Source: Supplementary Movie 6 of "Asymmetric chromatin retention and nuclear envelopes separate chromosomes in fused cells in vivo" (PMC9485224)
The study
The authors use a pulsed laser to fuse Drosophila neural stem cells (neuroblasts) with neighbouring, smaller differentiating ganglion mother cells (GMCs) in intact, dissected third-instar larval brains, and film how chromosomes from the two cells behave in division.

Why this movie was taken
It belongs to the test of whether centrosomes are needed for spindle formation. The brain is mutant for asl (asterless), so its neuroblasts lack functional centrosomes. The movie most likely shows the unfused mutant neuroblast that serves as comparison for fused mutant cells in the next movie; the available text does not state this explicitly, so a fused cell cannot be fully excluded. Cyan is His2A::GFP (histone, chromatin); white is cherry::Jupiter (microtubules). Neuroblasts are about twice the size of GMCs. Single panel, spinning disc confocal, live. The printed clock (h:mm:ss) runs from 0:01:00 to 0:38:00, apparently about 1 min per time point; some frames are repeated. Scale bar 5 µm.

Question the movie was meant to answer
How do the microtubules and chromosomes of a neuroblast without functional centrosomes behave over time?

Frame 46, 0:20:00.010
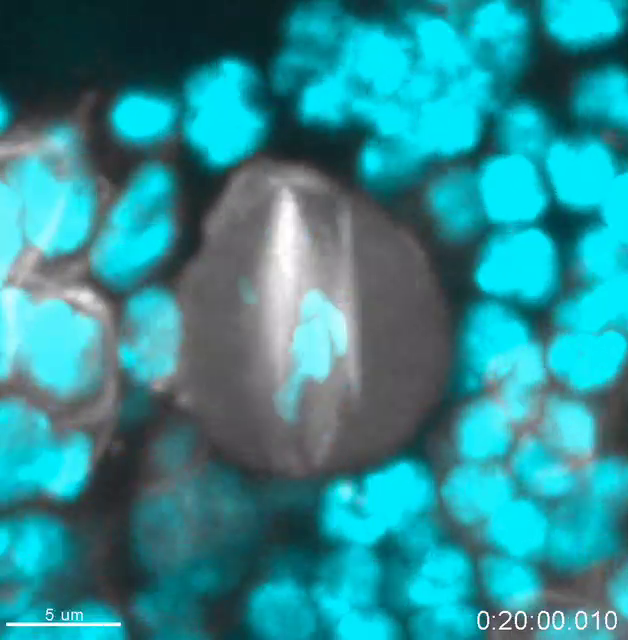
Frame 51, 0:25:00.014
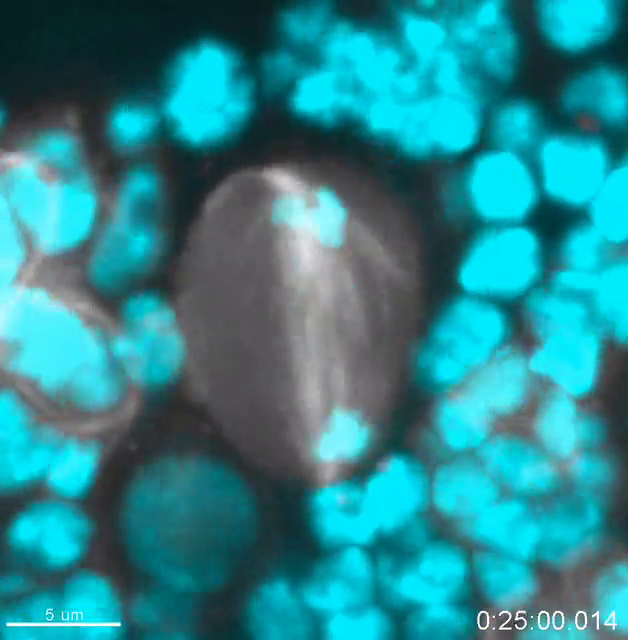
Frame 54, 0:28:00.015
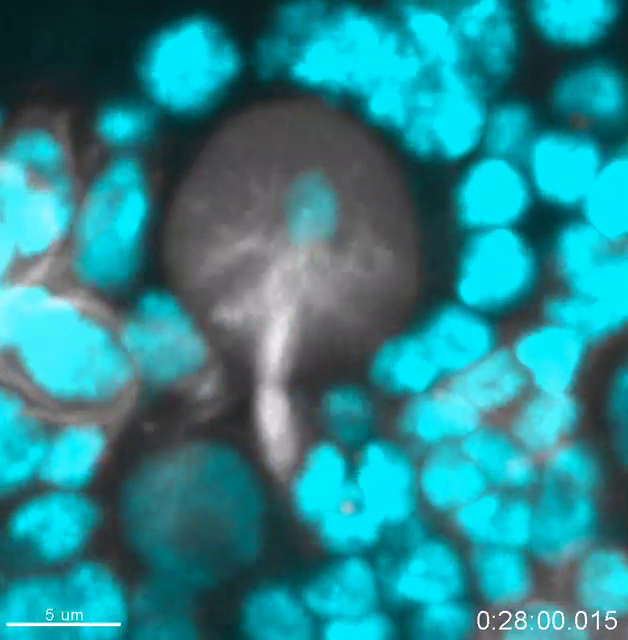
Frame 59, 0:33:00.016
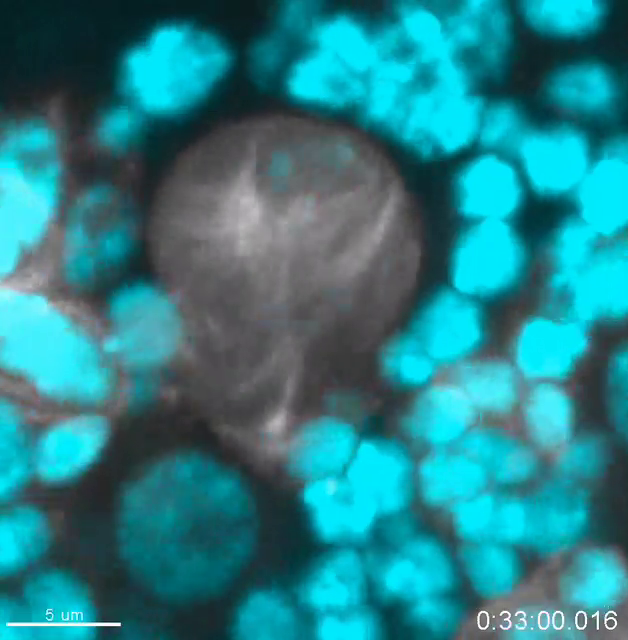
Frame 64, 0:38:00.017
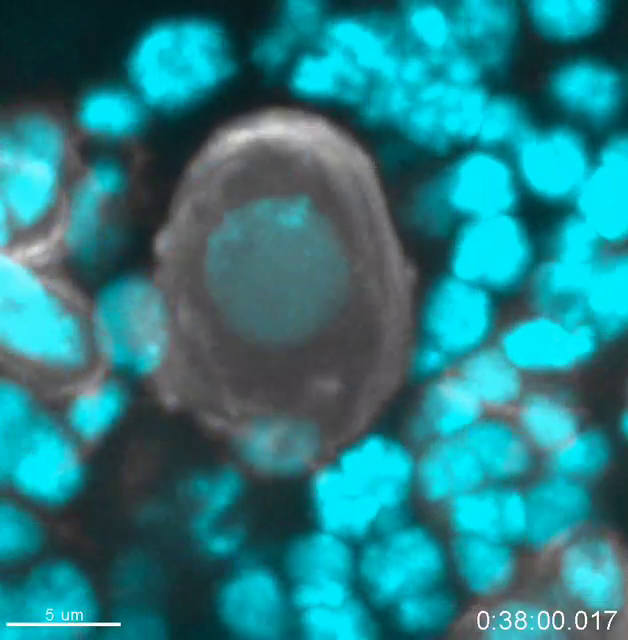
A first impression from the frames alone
The narrow neck broadens after the furrow, so abscission failure remains possible. Seen: the neck is narrow around a bright bundle at 28-31 min, then cytoplasm widens around the fading bundle and by 34-38 min the Jupiter outline is a broad oval reaching the small nucleus traced from the daughter side. A Jupiter line near that nucleus favours two cells but is not a membrane marker. Inference: this is either a daughter re-spreading against its sibling with a focal change, or slow furrow regression giving a binucleate neuroblast. The second would matter as a spontaneous mimic of the laser-made fusion and could compromise this cell as an unfused comparison for later divisions.

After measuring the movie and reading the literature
Divided stem cell spreads back over its daughter
In one fly neural stem cell without working centrosomes, the lower end broadens again after a small daughter is pinched off; one unmanipulated wild-type cell does much the same, so failed separation is possible but not the likeliest reading, and this movie cannot settle it.

The tests that would decide this (a membrane marker, cytoplasmic exchange, the next mitosis) cannot be run on this movie. Whether the bridge closed is therefore untested.

A fly neuroblast divides unequally, pinching off a small ganglion mother cell. The reader noticed that in this asl mutant cell, described by the authors as unfused, the narrow neck at 28-31 min becomes a broad oval by 34-38 min, and asked whether abscission failed.

The shape change is seen, in 1 of 1 unfused asl cell. On a fixed row through the neck, the Jupiter-positive width rises, unevenly, from 2.3-2.6 µm at 28-29 min to 6.7 µm at 33 min and about 10-11 µm at 36-38 min. The bright bundle shrinks from 2.0 µm2 at 31 min to nothing above threshold at 36 min. At 33-34 min the apical nucleus suddenly becomes a full disc, the frame difference jumps and the background correlates less well, so the optical section probably shifted. Broadening starts before this step, so focus is unlikely to be the whole cause.

Ordinary re-spreading is the best reading, at about 82%. The only comparable control, one wild-type neuroblast with a membrane marker (Movie 9), pinches, flattens its base, and within about five minutes pushes a broad basal end down over its daughters with a boundary visible; I judged this by eye. Wild-type Movie 2 shows the earlier stage, a waisted bundle against the daughter nucleus. In Movie 6 the bundle is also waisted and ends beside the small nucleus, and a Jupiter ridge lies above that nucleus, which stays small and basal.

Several measurements go the other way. The small nucleus dims to about the brightness of the large one, unlike Movie 2, although saturation, focus and time confound this. The midbody signal is lost by 36-38 min, while a bright spot persists in asl hybrid Movie 7 for about 13 min after anaphase. Movie 2 ends before any broadening. Movie 9 flattens first, which Movie 6 does not clearly do. The small nucleus also crosses a saturated clump, so its origin is uncertain. I keep regression at about 10%.

Fig. 3g stops at telophase, and the paper does not discuss the later outline in the passages read. For hybrids the authors report no cytokinesis failures, citing midbody formation. Centrosome-less sas4 neuroblasts complete ring constriction (n=10; PMC4544045), and the midbody normally sits at the new interface (PMC6138640).

Conclusion: the broadening is real; its cause is inferred from one cell and one control. Spontaneous fusion is unlikely but not excluded. Low interest.

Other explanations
Slow furrow regression giving a binucleate neuroblast: about 10%. For: near-continuous Jupiter outline around both nuclei at 36-38 min; nuclear dimming and early loss of the midbody signal (a, b above); PMC4544045 saw many polyploid cells in tumbleweed knockdown and quick midbody loss in pavarotti/tumbleweed-deficient cells, from which its authors speculate that failed abscission follows full constriction. Against: waisted bundle, Jupiter ridge, basal position and small size of the nucleus, Movie 9, sas4 ring closure. The dimming is confounded by saturation, decondensation and focus.
Focus change alone: about 8%. For: frame 60 jump. Against: widths rise in frames 56-59 and stay high or rise in frames 61-63.
Small nucleus is a pre-existing neighbour: not excluded (saturated clump). It would weaken the binucleate reading; it is compatible with re-spreading and counted there.

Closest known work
Nearest: PMC4544045 (opened in passages). Same: live furrow imaging of larval neuroblasts, including centrosome-less sas4 cells that complete constriction (n=10); regression in scpo, and incomplete constriction in rod and colcemid cells. Differs: sas4 not asl, myosin marker, later outline not covered in the passages read.
PMC6138640 (opened in passages). Same: midbody present at the newly formed neuroblast/GMC interface from cytokinesis onward; membrane-marked neuroblasts over two divisions; sas4 mutants used. Differs: about division orientation.
PMC9485224 (source, opened): Movie 9 shows wild-type re-spreading without comment in the passages read.
PMC4312039 (abstract only): delayed abscission in fly female germline stem cells without ALIX or Shrub.
Left as new: only the late outline of one asl cell, which resembles one wild-type cell. I found no paper that measures neuroblast basal re-spreading; that it is normal rests on Movie 9.

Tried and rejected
Repeated or spliced frames: none in 57-64. Focus change as the full cause: disfavoured, broadening starts before the jump. Similar histone brightness of the two nuclei: not usable as proof of mixing, because of saturation, size, time and focus; kept as evidence against my reading. Half-saturation area of the small nucleus before frame 63 and its width/height at frames 61-62: merged with neighbours, unusable. Jupiter ridge as a membrane test: shows only a ridge. Movies 7 and 11 as repeats: not scorable. Movie 9 widths were judged by eye, not measured. Searches for asl neuroblast cytokinesis failure gave no direct hit.

